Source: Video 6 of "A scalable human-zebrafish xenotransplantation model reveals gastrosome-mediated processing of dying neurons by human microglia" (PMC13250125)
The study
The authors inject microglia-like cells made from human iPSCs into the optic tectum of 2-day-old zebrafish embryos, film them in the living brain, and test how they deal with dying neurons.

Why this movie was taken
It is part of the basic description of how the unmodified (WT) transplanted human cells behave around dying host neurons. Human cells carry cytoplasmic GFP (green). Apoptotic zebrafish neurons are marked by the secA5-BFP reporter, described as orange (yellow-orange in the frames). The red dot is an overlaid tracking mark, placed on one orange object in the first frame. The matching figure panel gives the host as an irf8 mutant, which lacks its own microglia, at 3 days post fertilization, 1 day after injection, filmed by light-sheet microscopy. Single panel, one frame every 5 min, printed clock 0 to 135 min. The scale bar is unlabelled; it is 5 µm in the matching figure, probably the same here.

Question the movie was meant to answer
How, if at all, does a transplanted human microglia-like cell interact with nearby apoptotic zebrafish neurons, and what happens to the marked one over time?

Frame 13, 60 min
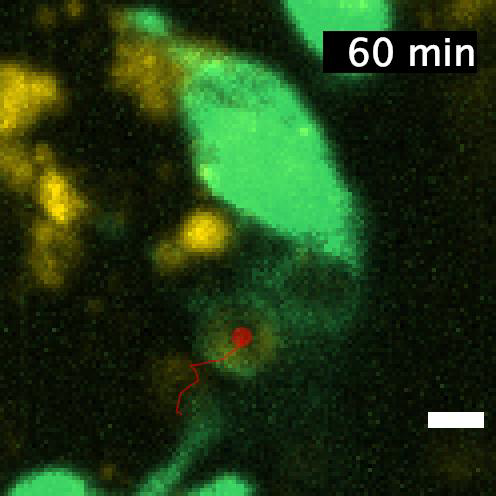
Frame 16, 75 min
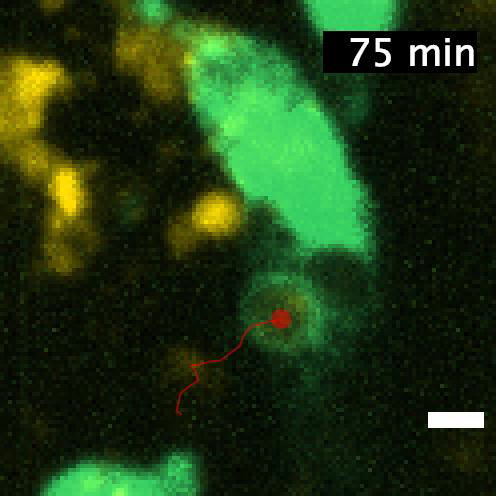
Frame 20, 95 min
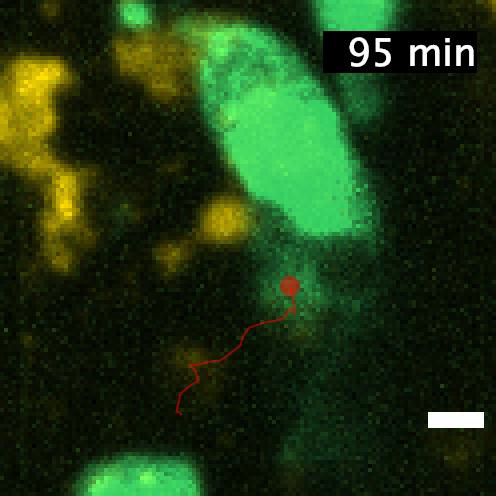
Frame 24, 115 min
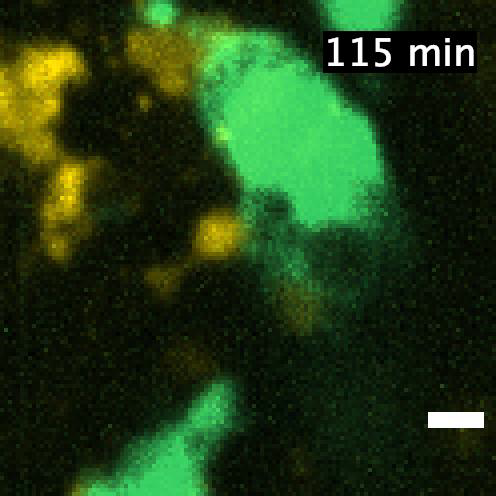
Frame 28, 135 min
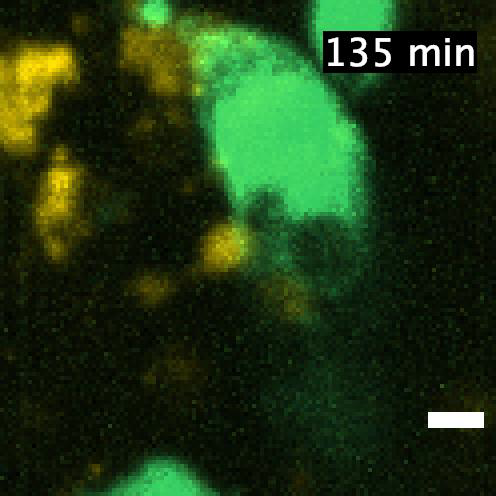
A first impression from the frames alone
The engulfed corpse may tear or be partly taken, leaving a persistent secA5 remnant. Seen: as the GFP rim closes (45-50 min), a dim secA5 lobe lies outside it. When the enclosed part is drawn away from 55 min, the lobe stays, moves only with the tissue and remains faintly visible to about 130 min. The second human cell sends processes to this site at 60-65 and 105 min without taking it. Known: phagocytes can take part of a target, and apoptotic neurons break into fragments. Inference: the cup closed across a deformable corpse and pinched off one part, so uptake was incomplete and some of the fall in secA5 inside the rim is lost material, not digestion. A separate dim corpse hidden behind the first is the main alternative.

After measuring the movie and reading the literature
Engulfed dying neuron may leave a piece behind
In one filmed event, a faint blob of dying-cell label stays at the old spot for more than an hour after a transplanted human microglia-like cell pulls a dying zebrafish neuron away; it may be a piece of the same corpse, but a second corpse hidden at another depth cannot be ruled out.

The tests that would settle this, a z-stack at 35-60 min and a label for one neuron, could not be run. What follows rests on one event.

A human microglia-like cell forms a cup around a secA5-marked zebrafish neuron, closes it near 50 min and draws the corpse towards its body. A blob of label is left at the old site. It is real: after separating the colours it exceeds an empty patch in 17 of 17 frames from 55 to 135 min, has essentially no GFP except where a process crosses it, and outlasts the red trail.

Where it came from is inference. At 40 min the signal is unbroken across lobe and corpse; at 45 min a GFP band crosses it; a clear gap is there by 60 min. The lobe side stays put while the other side moves off. A cup closing across one corpse would give this. So would pulling a bright corpse away from in front of a dimmer one. Carrying the remnant back with the tissue did not decide: the fit is poor in frames 6-7, good in frames 2-5, the drift estimates differ by about 10 px, and the remnant fails the same test against its own later frames. A hidden object could be placed within the corpse outline in every frame up to 40 min. The lobe also fails to follow the tissue sideways. I give 0.50 to a piece of the same neuron, torn or already blebbed, and 0.37 to a separate object.

Two parts of the first reading need narrowing. Lost material is not the main cause of dimming: the remnant is 25-32% of the 40-60 min fall, and the enclosed signal goes on falling while the remnant stays level. Depth changes may do much of it, since label reappears near the vesicle after 110 min. And the second cell may have taken some: the lobe's lower part disappears at 70-75 min as its process withdraws.

No opened movie repeats a tear (0 of 4). In Video 7 a satellite that was already separate is left outside a closed cup, which favours ordinary incomplete collection of fragments.

The source paper describes only full or aborted uptake; its Fig. 2G shows the same event without comment. Fly embryos already show fragmenting corpses cleared by several macrophages, and the earlier zebrafish work sorts cups into success and abortion. If real, this is one new example of a familiar kind.

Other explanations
1. A separate dim secA5 object behind or beside the corpse, uncovered when it left: about 0.37. For: crowded field; lobe dimmer and more diffuse; the early images leave room for it. Against: unbroken signal before closure; imperfect fit at frames 6-7.
2. A pre-formed bleb of the same neuron that was not taken: inside the 0.50 above; the Video 7 satellite is such a case or a neighbour. It cannot be told from a tear here.
3. Free reporter or released contents: about 0.08. A compact lobe lasting over 75 min speaks against it.
4. Artefact (overlay trail, GFP bleed-through, compression): about 0.05. Against: no GFP at the site in most frames, and it persists after the trail is gone from frame 23.
Sub-claim that the fall in secA5 inside the ring is lost material: at most a part. The remnant (46-58) equals 25-32% of the 40-60 min drop of 183, and only if it all came from that corpse. After separation the enclosed signal falls from 116 to 12 while the remnant stays level. Bleaching is unlikely: the left cluster rises over that time. Movement in depth could explain much of the fall: secA5 reappears near the vesicle at 110-135 min, and the remnant itself swings from 39 to 55 and back to 37 at 120-130 min.

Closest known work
Nearest opened: PMC7612538. In fly embryos several macrophages were often needed to clear one fragmenting corpse. Same: one corpse not cleared by one uptake. Differs: fly macrophages, and the corpse fragments.
PMC9674339 (opened): zebrafish microglia, same secA5 reporter; almost 60% of cups close and 40% abort. Same assay; no partial uptake in the keyword passages.
PMC7262594 (opened): fly macrophages draw in small pieces with filopods, mainly when scar or arp3 is lost.
PMC4553390 (opened): AnnexinV-positive fragments around laser-killed zebrafish neurons, taken up by microglia.
Not opened, abstract openings only: PMC7963485 and PMC5964317 (microglial trogocytosis), PMC12716991 (target tension and trogocytosis).
Left as new, if real: a lobe left outside a closing cup of a human microglia-like cell in the zebrafish brain, in one event. Mazaheri 2014, the original study with this reporter, was not read.

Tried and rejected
Phase correlation of the left cluster gave inconsistent drift; template matching was used instead, and its two regions still differ by up to about 10 px. A first noise estimate included the scale bar (redone). The dim spot at lower right was lost as a landmark. Back-projection of the remnant to test for a hidden static object did not decide, and failed its own check on later frames. Overlay trail and bleed-through were tested and rejected. Sums after about frame 20 use an approximate mask and are only indicative. A first version of this report gave 0.55 and 0.30; both were lowered after weighing the contrary measurements.

